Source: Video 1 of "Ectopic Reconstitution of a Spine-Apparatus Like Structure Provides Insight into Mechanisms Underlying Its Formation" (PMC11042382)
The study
The authors express synaptopodin, an actin-binding protein needed for the spine apparatus (a stack of ER cisterns in neuronal dendritic spines), in neurons and in non-neuronal cells, and ask how it relates to actin and to the ER.

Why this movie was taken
It is a test of the relationship between synaptopodin-positive structures and the ER. A COS-7 cell (fibroblastic line) expresses mRFP-synaptopodin (magenta) and the ER protein EGFP-MOSPD1 (green); overlap looks white. The cell is exposed to drastic hypotonic conditions, an approach used before to examine ER contacts with other structures. Single panel, live fluorescence imaging. The printed clock runs from 0.0 to 70.5 min over 48 frames, so about 1.5 min per frame. The exact moment of the medium change relative to 0.0 min is not stated. No scale bar is given.

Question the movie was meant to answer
During hypotonic exposure, what happens to the ER and to the synaptopodin-positive structures, and how are the two positioned relative to each other over time?

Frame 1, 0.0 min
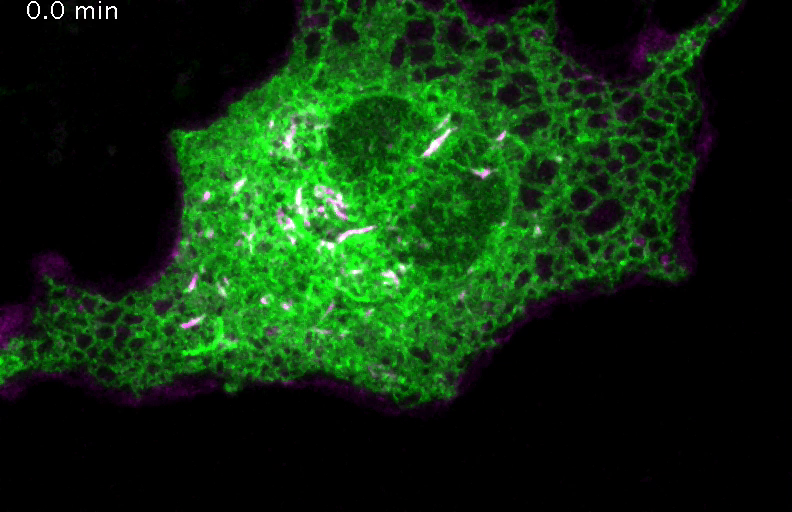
The ER of this COS-7 cell is still an intact, continuous network, with no obvious hypotonic swelling. EGFP-MOSPD1, an ER membrane protein, outlines thin peripheral tubules joined at junctions into polygons, and a much denser mesh of tubules or sheets around two dim, rounded areas, probably two nuclei or lobes of one. The larger dark meshes are cytoplasm between tubules, not swollen ER lumen. Such a network normally remodels constantly along microtubules while its membrane and lumen stay connected.

mRFP-synaptopodin, which binds actin, forms short rods, curved bars and clumps, mostly in the central, ER-rich cytoplasm, plus a faint rim at the cell edge that probably reflects cortical actin. Many rods coincide with strong MOSPD1 signal, suggesting that ER membrane lies on or within them. In neurons, synaptopodin is needed for the stacked ER of the spine apparatus, so these rods may be related assemblies, although their fine structure is not resolved here.

Where the ER is this crowded, overlap could be mere proximity. Hypotonic medium drives water into the cell, and in other work it breaks the ER into large vesicles while its contacts persist. If the rods are truly attached, they should stay against the swollen ER membrane; if not, they should separate from it.

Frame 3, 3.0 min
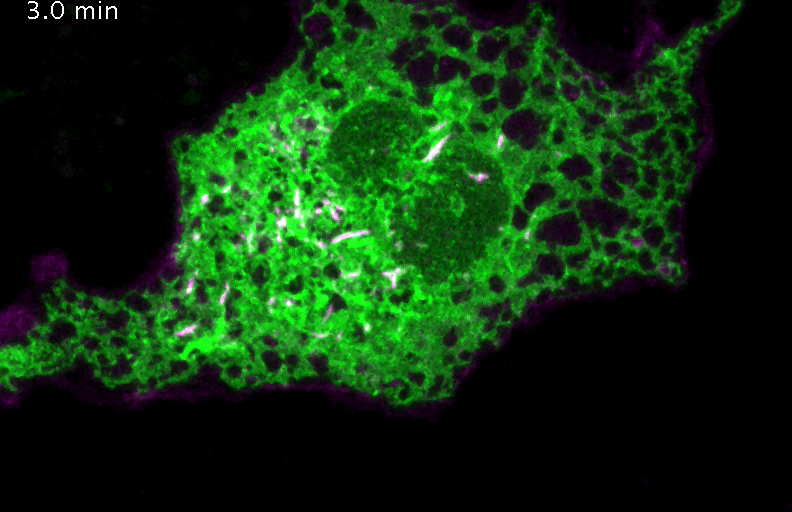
The ER is starting to respond, most likely to water entering the cell. Peripheral meshes are already enlarging within the first 1.5 min, while rounded dark gaps open in the dense central ER mainly in the second half of the interval. Fine polygons give way to larger meshes with thicker MOSPD1-positive walls. Tubules are probably widening and fusing or retracting as osmotic swelling changes membrane tension. The thick, irregular walls suggest that the gaps are still cytoplasm or swollen organelles rather than ER lumen, but a membrane marker cannot settle this. The ER still looks connected, and the cell outline barely moves, so any swelling may be mainly in height.

Most larger synaptopodin rods keep their position and orientation, including the long ones beside the nuclei, and ER membrane still lies along them. The cluster left of the nuclei thins after 1.5 min, through either rearrangement or a focus shift as the cell swells. Persistent overlap while the surrounding ER reorganises favours attachment, although the ER remains too crowded to exclude proximity.

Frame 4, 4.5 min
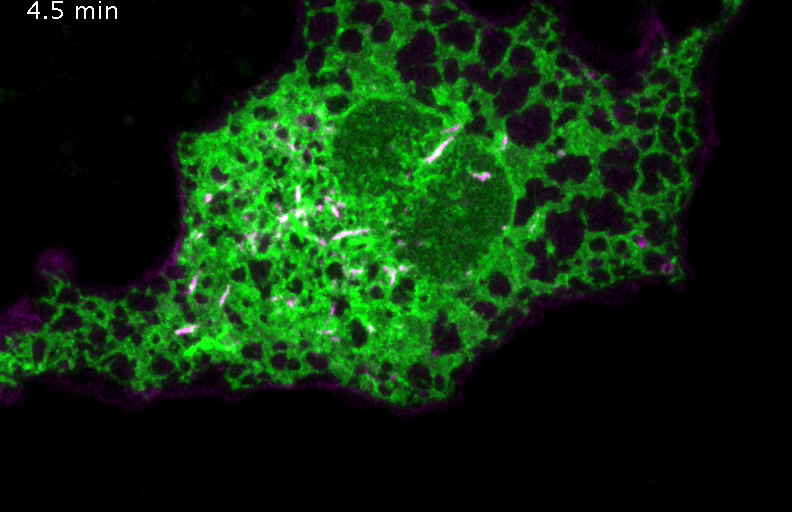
The ER network keeps coarsening as the cell probably continues to take up water. On the far side of the nuclei, neighbouring meshes appear to merge into larger, lobed gaps, and more gaps open in the dense central ER. MOSPD1-positive membrane is being drawn into thicker walls between them, but it still looks continuous, with no clear sign of breakup into vesicles. A faint mRFP-synaptopodin haze in many gaps supports their being cytoplasm, although cortical signal from above or below could contribute. The nuclei look slightly larger with clearer rims, consistent with swelling or a small focus shift.

The synaptopodin rods are more stable than the ER around them. The long rods beside the nuclei keep their place and MOSPD1 overlap, and the Y-shaped assembly stays in one piece, although the link to one arm dims. One rod lies along the edge of a gap with little MOSPD1 overlap along part of its length, so ER coverage is not uniform. Attachment remains plausible but unproven.

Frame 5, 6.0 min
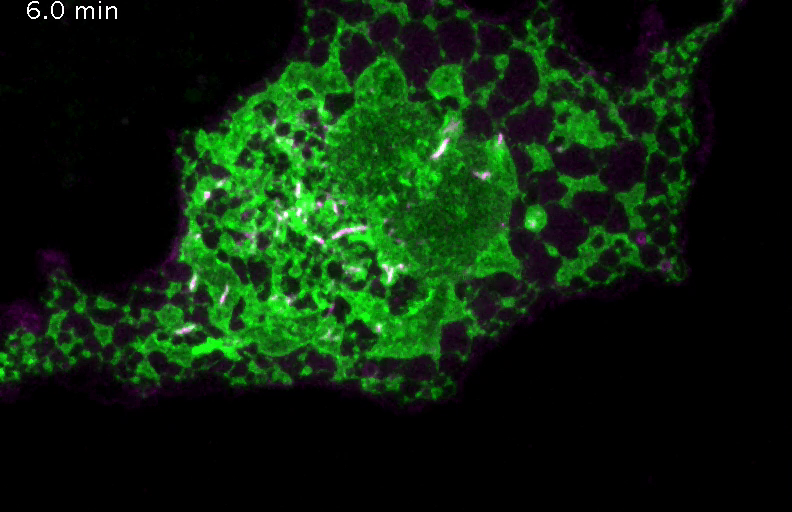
The ER is passing from a coarse mesh towards swollen, discontinuous-looking shapes. At the periphery, MOSPD1-positive membrane gathers into broad patches joined by thin strands, and in the tapering process it becomes beaded, with a few beads already ring-like, probably as osmotic swelling and membrane tension redistribute it. A rounded MOSPD1-positive body appears beside the nucleus and a dome bulges at the nuclear edge; both may be early swollen ER cisternae, although most of the network still looks connected. Grainier membrane over the nuclei and blurred nuclear rims suggest that the cell's height or focus has shifted, so some apparent sheet expansion could come from a different optical plane.

The synaptopodin rods largely hold their positions and MOSPD1 overlap as this membrane reshapes, which strengthens the case for attachment. The rod between the nuclei looks shorter, its outer part blurred. The Y-shaped assembly keeps its three arms while a large cytoplasmic gap opens against it.

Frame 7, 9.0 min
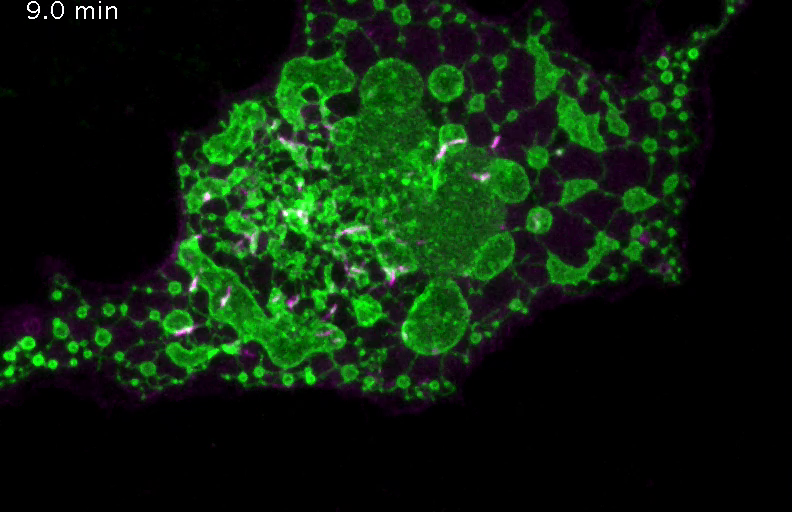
The ER is now breaking up into swollen vesicles and cisternae, probably because water is entering its lumen and tubules are giving up membrane to rounder compartments. By 7.5 min, large bodies round up beside the nuclei and, at the same time, beads in the thin processes become small vesicles with sharp MOSPD1 rims; the broad periphery between them stays in irregular patches. Thin strands still join many compartments, so fragmentation looks incomplete, although in other hypotonically swollen cells a luminal protein stopped exchanging between ER units after about 5 min (PMC6733880). The dome and patches noted earlier were therefore early swollen ER, while the dark meshes are cytoplasm outside it. Near the tail, a patch of ER has become one long, smooth-edged cisterna.

Synaptopodin rods mostly survive, and several now sit on recognisable ER compartments. The rod between the nuclei bends along the base of a new vesicle, another lies at the edge of a perinuclear bulge, and one near the tail touches a small vesicle. The short rod beyond the right-hand nucleus stands in open cytoplasm, yet MOSPD1 along it is about 2.5 times that of its surroundings and a bead of ER sits at its end, so it has probably kept a thin piece of ER. This favours attachment over crowding.

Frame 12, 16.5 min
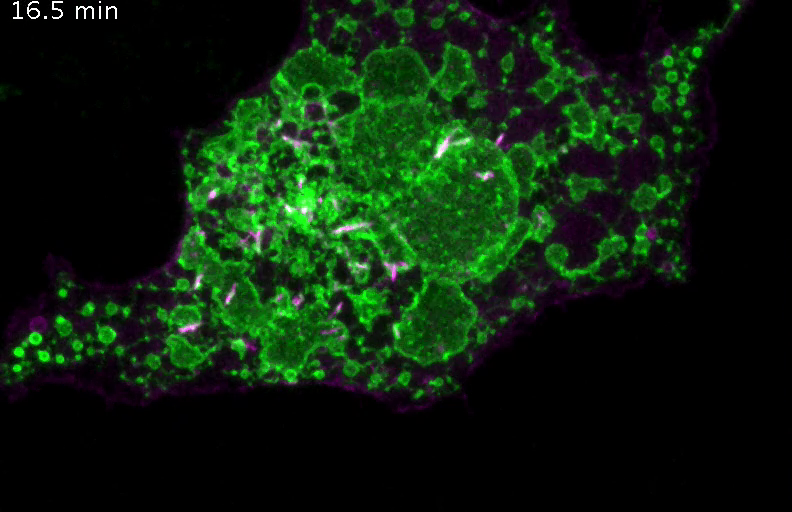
The ER stops swelling smoothly and its large compartments lose tension. Round cisternae beside the nuclei become angular and ruffled, mostly between 10.5 and 12 min, and then change little. Membrane in excess of the enclosed volume would produce this, so they may be losing water, perhaps through volume recovery or a medium change; but the dome at the left nucleus hardly loses projected area, so a loss of volume is inferred, and compression by neighbouring organelles could contribute. Many small vesicles in the thin processes stay round, so the response is uneven. The long cisterna near the tail becomes irregular and lobed. The right-hand nucleus looks broader with a clearer rim, and adjoining ER flattens against it, through nuclear expansion, cell flattening or a focus change.

The synaptopodin rods keep their positions and orientations, and several still overlap MOSPD1. The rod at the perinuclear bulge now lies inside the nuclear outline, apart from that compartment, so its attachment there is doubtful, although it carries its own MOSPD1 signal above the level around it. The short rod beyond this nucleus also keeps MOSPD1 along its length.

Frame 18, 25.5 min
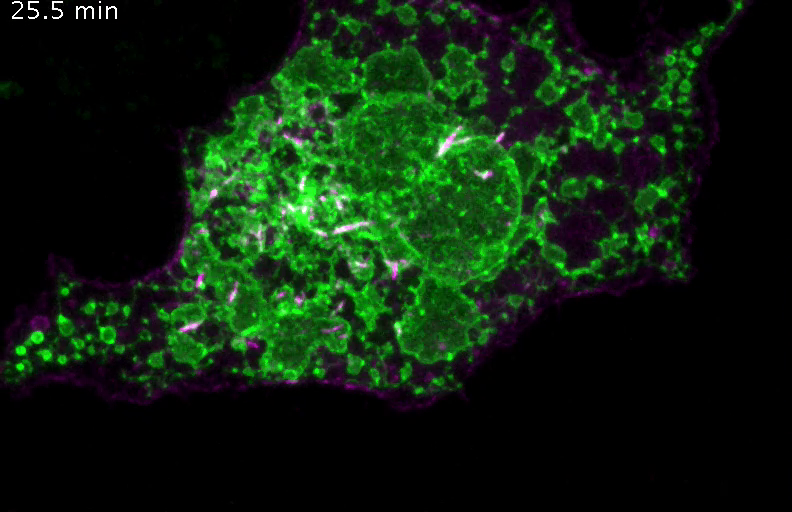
The ER stays slack, with no new round of swelling. The big cisternae around the nuclei become more scalloped while their projected area changes little: the dome at the left nucleus flattens without getting smaller and its round neighbour shrinks only slightly. Slow water loss, faster than membrane is removed, would fit, but area in one plane cannot prove it. The flattened cisterna against the right-hand nucleus loses its clear outline. In the broad periphery, several swollen bodies become smaller and more irregular and hang on thin MOSPD1 strands around wide cytoplasmic spaces, which may be an early return towards a network; their combined area falls by only a few per cent. Many tail vesicles stay round. The nuclear rims sharpen while the cell outline barely changes.

The synaptopodin rods remain the stable element: those beside the nuclei and near the tail hold position, many still overlapping MOSPD1. Extra rods near the bright central ER show up from about 21 min and partly fade again, more likely a focus shift than assembly. The short rod beyond the right-hand nucleus still carries MOSPD1, and a faint ER body now lies beside it.

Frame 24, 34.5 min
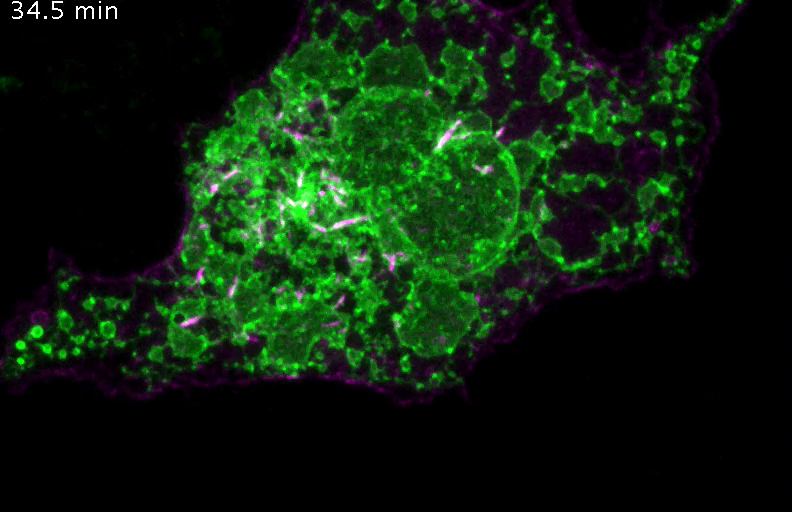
The ER changes slowly, with its slack compartments perhaps moving further towards a network at the periphery. In the process beyond the right-hand nucleus, rounded MOSPD1-rimmed vesicles become smaller, more irregular and partly joined in chains. Around the wide cytoplasmic spaces nearby, thin strands link the ragged bodies more clearly, although the combined area of these bodies hardly falls. Slow water loss with tubule regrowth or refusion is possible, but no individual fusion is resolved. The large perinuclear cisternae change less, keeping scalloped outlines, and some vesicles near the tail tip stay round, so recovery still lags there.

The synaptopodin rods hold position while ER shape changes around them. Extra rods in the central cluster appear, fade and return within minutes, which supports focus shifts over assembly. A thin-walled ER compartment is now clearer between the forked rod at the nuclei and the short rod beyond the right-hand nucleus, which itself still holds MOSPD1 above the level around it; contact with that compartment is not resolved.

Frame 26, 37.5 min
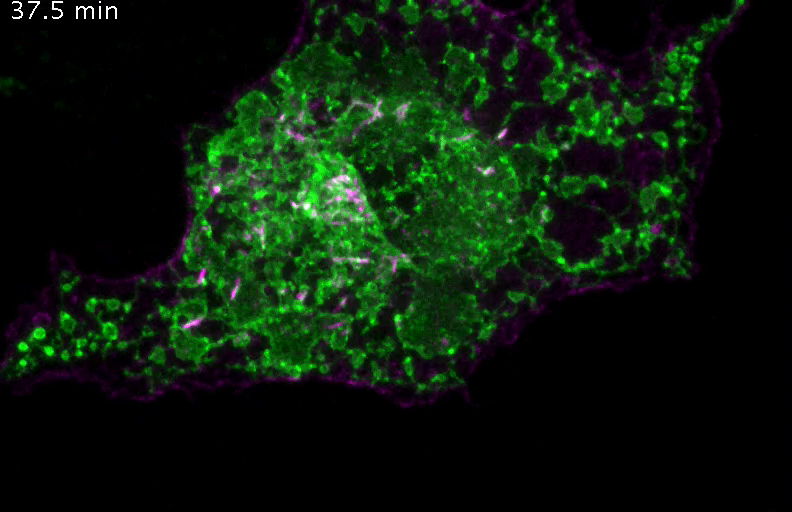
The thick centre of the cell appears at a different depth, either because the focus shifted or because its height changed suddenly. Little changes until 36 min. By 37.5 min both nuclear rims have faded, ER mesh lies across the nuclei, and the big perinuclear cisternae lose their crisp outlines, while ER bodies in the thin periphery and tail largely keep their places. Whole-cell collapse or sudden ER refusion is therefore unlikely. Water loss or a medium change could have lowered the cell, but the frames cannot separate that from drift, so the blurred cisternae are not evidence of recovery.

The forked rod at the nuclei and the long central rod drop out of view, while branched synaptopodin assemblies appear near the upper nuclear edge and short bars appear in a dense ER wedge beside the nuclei. The bars lie where a cluster was seen at the start of the movie and thinned by 3 min, so that thinning was probably in large part a change of depth and not loss. They too overlap MOSPD1, though crowding limits the inference. Rods near the tail, and the short one beyond the right-hand nucleus, stay put.

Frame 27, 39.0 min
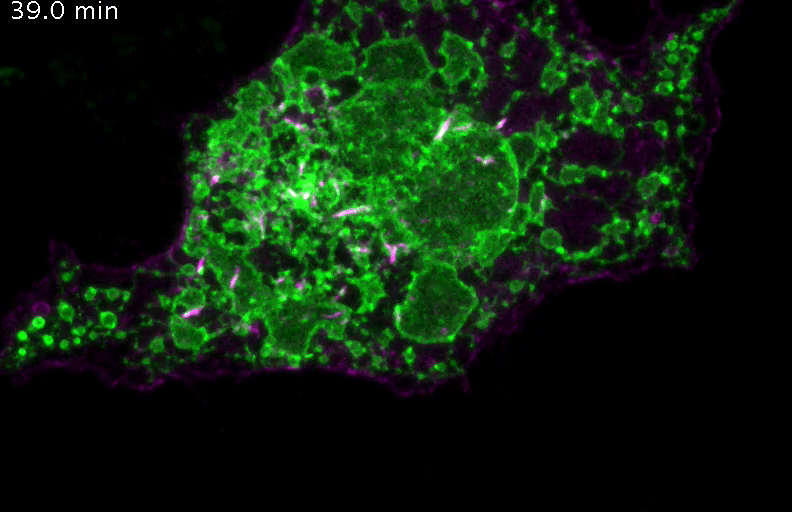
The large swollen cisternae never collapsed. Within 1.5 min the MOSPD1 outlines of those around the nuclei are crisp again, in nearly the same places, and the right-hand nucleus regains part of its rim. ER could hardly refuse and reswell into the same shapes so quickly, so the change at 37.5 min was mostly focus; sudden water loss now looks unlikely. ER mesh still covers the left-hand nucleus, so the depth has not fully returned. In this same step the whole cell jumps sideways in the field, about three times further than in any earlier step. A jump on top of a focus change suggests that the dish was disturbed, as during a medium exchange, though none is recorded. The ER has not answered yet: peripheral bodies are as ragged as before, even if some outlines look sharper.

The long central synaptopodin rod and the forked rod at the nuclei reappear as before, while the branched assemblies and most short bars in the ER wedge drop out. Synaptopodin structures therefore lie at several depths, and these persisted unseen. The returned rods still overlap MOSPD1, consistent with attachment. The Y-shaped one borders open cytoplasm with only patchy overlap, so ER coverage remains uneven.

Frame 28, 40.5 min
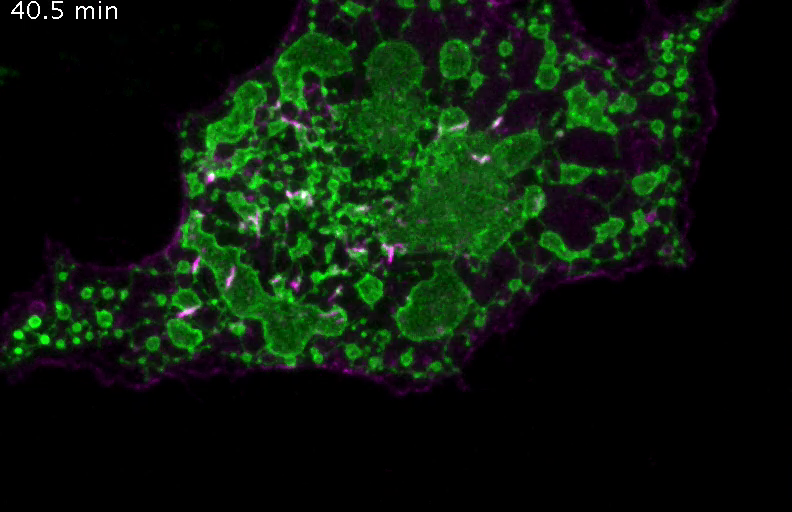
The ER enters a second round of swelling and fragmentation, though a focus shift toward the cell base contributes. The dense central mesh becomes small, separate MOSPD1-rimmed vesicles in open cytoplasm, and the ragged ER near the left edge and tail becomes long, sharply outlined cisternae again. Scalloped compartments above the nuclei round up within this one step. Peripheral bodies also become more compact, with thin strands still joining many, so focus alone is an unlikely explanation. Renewed water entry would fit, and its onset straight after the focus change and sideways jump of the cell makes an unrecorded medium exchange a plausible trigger. The loss of the right-hand nuclear rim under a grainy ER sheet points to the focus shift.

The long central rod mostly drops out, and the thick arm of the forked rod is lost from view, so their fate is unknown. The remaining thin arm curves along the base of a rounded ER compartment, and a rod near the tail overlies a smooth cisterna. Even the short rod in open cytoplasm beyond the right-hand nucleus carries over three times the MOSPD1 around it. Clearer cytoplasm makes these associations more convincing than before, but the Y-shaped assembly still has only patchy MOSPD1 overlap.

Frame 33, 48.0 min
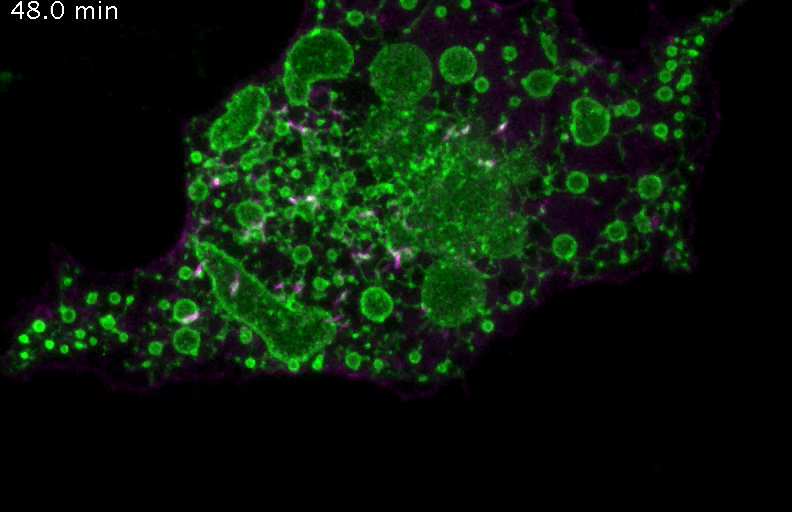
The ER is swelling again: water entering its lumen takes up slack membrane, and tension rounds the ruffled compartments. Small peripheral bodies become smooth MOSPD1-rimmed spheres mostly by 43.5 min, while the large star-shaped one rounds progressively until about 46.5 min. The cisterna below the right-hand nucleus goes from lobed to pear-shaped to nearly spherical. This supports renewed hypotonic swelling, whose trigger is still unknown. The long cisterna near the tail smooths but stays elongated, perhaps held by attachments or crowding. Thin strands still link some vesicles, so fragmentation remains incomplete.

The synaptopodin rods barely move or turn. Near the tail, one stays pressed against a rounding vesicle, and in the central ER a vesicle rounds up against a branched assembly, as expected if they are attached. The long central rod and the forked rod's thick arm return between 42 and 45 min, then fade as perinuclear bulges also leave view, so their loss at 40.5 min was a focus effect, not disassembly.

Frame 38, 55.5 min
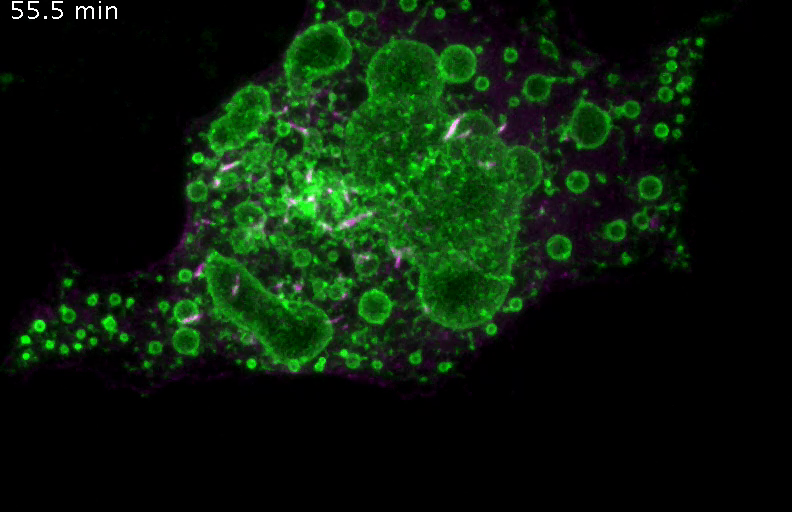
The ER holds its second swollen state, with slower rounding than before. Most peripheral MOSPD1 vesicles keep their size and place, suggesting that water entry into the ER is nearly balanced, while the long cisterna near the tail fills out and its pointed end retracts and blunts. The abrupt change between 52.5 and 54 min is mostly a focus shift away from the cell base: both nuclear outlines, the domes beside them and a dense central ER cluster return together. The scarcer peripheral strands could likewise lie below focus, so they do not prove complete fragmentation. The perinuclear domes, now cut nearer their widest level, are smooth, as expected of taut, refilled compartments.

The long central synaptopodin rod and the forked rod's thick arm return at their old sites, the central one turned by about 15°, confirming that they outlasted both rounds of swelling. The forked rod again lies at the base of a rounded ER dome, and the central rods overlap MOSPD1. Repeated pairing through deflation and reswelling strengthens the case for attachment, though crowding still limits the central cluster.

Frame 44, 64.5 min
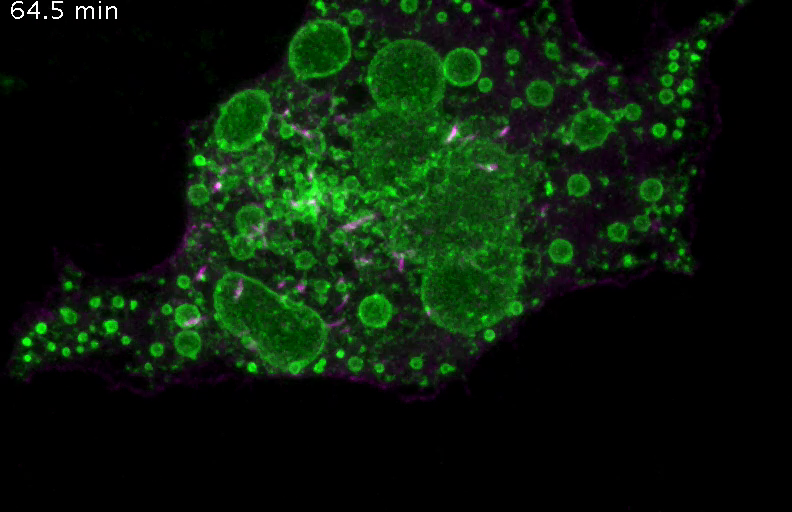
The largest ER compartments are still relaxing towards spheres, so the second swelling is not quite over. The bean-shaped cisterna at the upper cell edge becomes nearly circular, its lobed neighbour becomes a smooth oval, and the long one near the tail shortens into a broad ellipse, its last point rounding off by about 57 min. These changes are gradual. Slow water entry or membrane tension redistributing a fixed volume could drive them. Small MOSPD1 vesicles hardly change, having rounded earlier. The nuclear rims and adjoining domes fade as focus drifts towards the cell base, where fine ER strands reappear, supporting their having been hidden at 55.5 min.

The synaptopodin rods are barely carried along. The rod overlying the tail cisterna moves less than a tenth as far as that cisterna's end, which retracts towards it, suggesting that the actin-based rod is anchored while membrane reshapes around it. The central rod also persists; the forked rod dims, and one of two rods near the left edge fades by 63 min while its neighbour stays, probably with focus.

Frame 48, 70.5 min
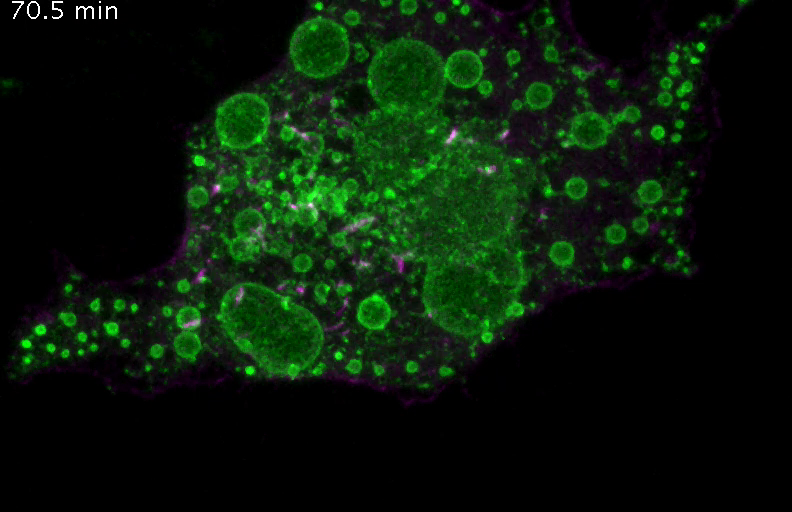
The ER keeps relaxing into separate, minimum-area compartments as the movie ends. The smooth oval at the cell's upper edge becomes a sphere, mostly by 70.5 min, and the cisterna near the tail shortens into a rounded ellipse as its blunt end retracts; small vesicles barely change. Membrane tension rounding a nearly fixed volume fits better than fast water entry. The dense central cluster loosens into distinct MOSPD1-rimmed vesicles, through late fragmentation, a small focus drift, or both.

The synaptopodin structures persist, though dimmer than at the start, which gradual bleaching could explain. As one central vesicle becomes clear, a bent assembly lies along its rim, and other rods still cross or border vesicles. The rod on the tail cisterna shifts slightly once the retracting end reaches it, by a small fraction of its own length, while a nearby rod stays put, so the membrane may pull on it weakly. Rods as a group still hold about 1.4 times the MOSPD1 signal of nearby positions. Persistent pairing after the ER has fragmented makes physical attachment the likeliest explanation, though patchy overlap, as on the Y-shaped assembly, and limited depth resolution leave direct contact unproven at some sites.

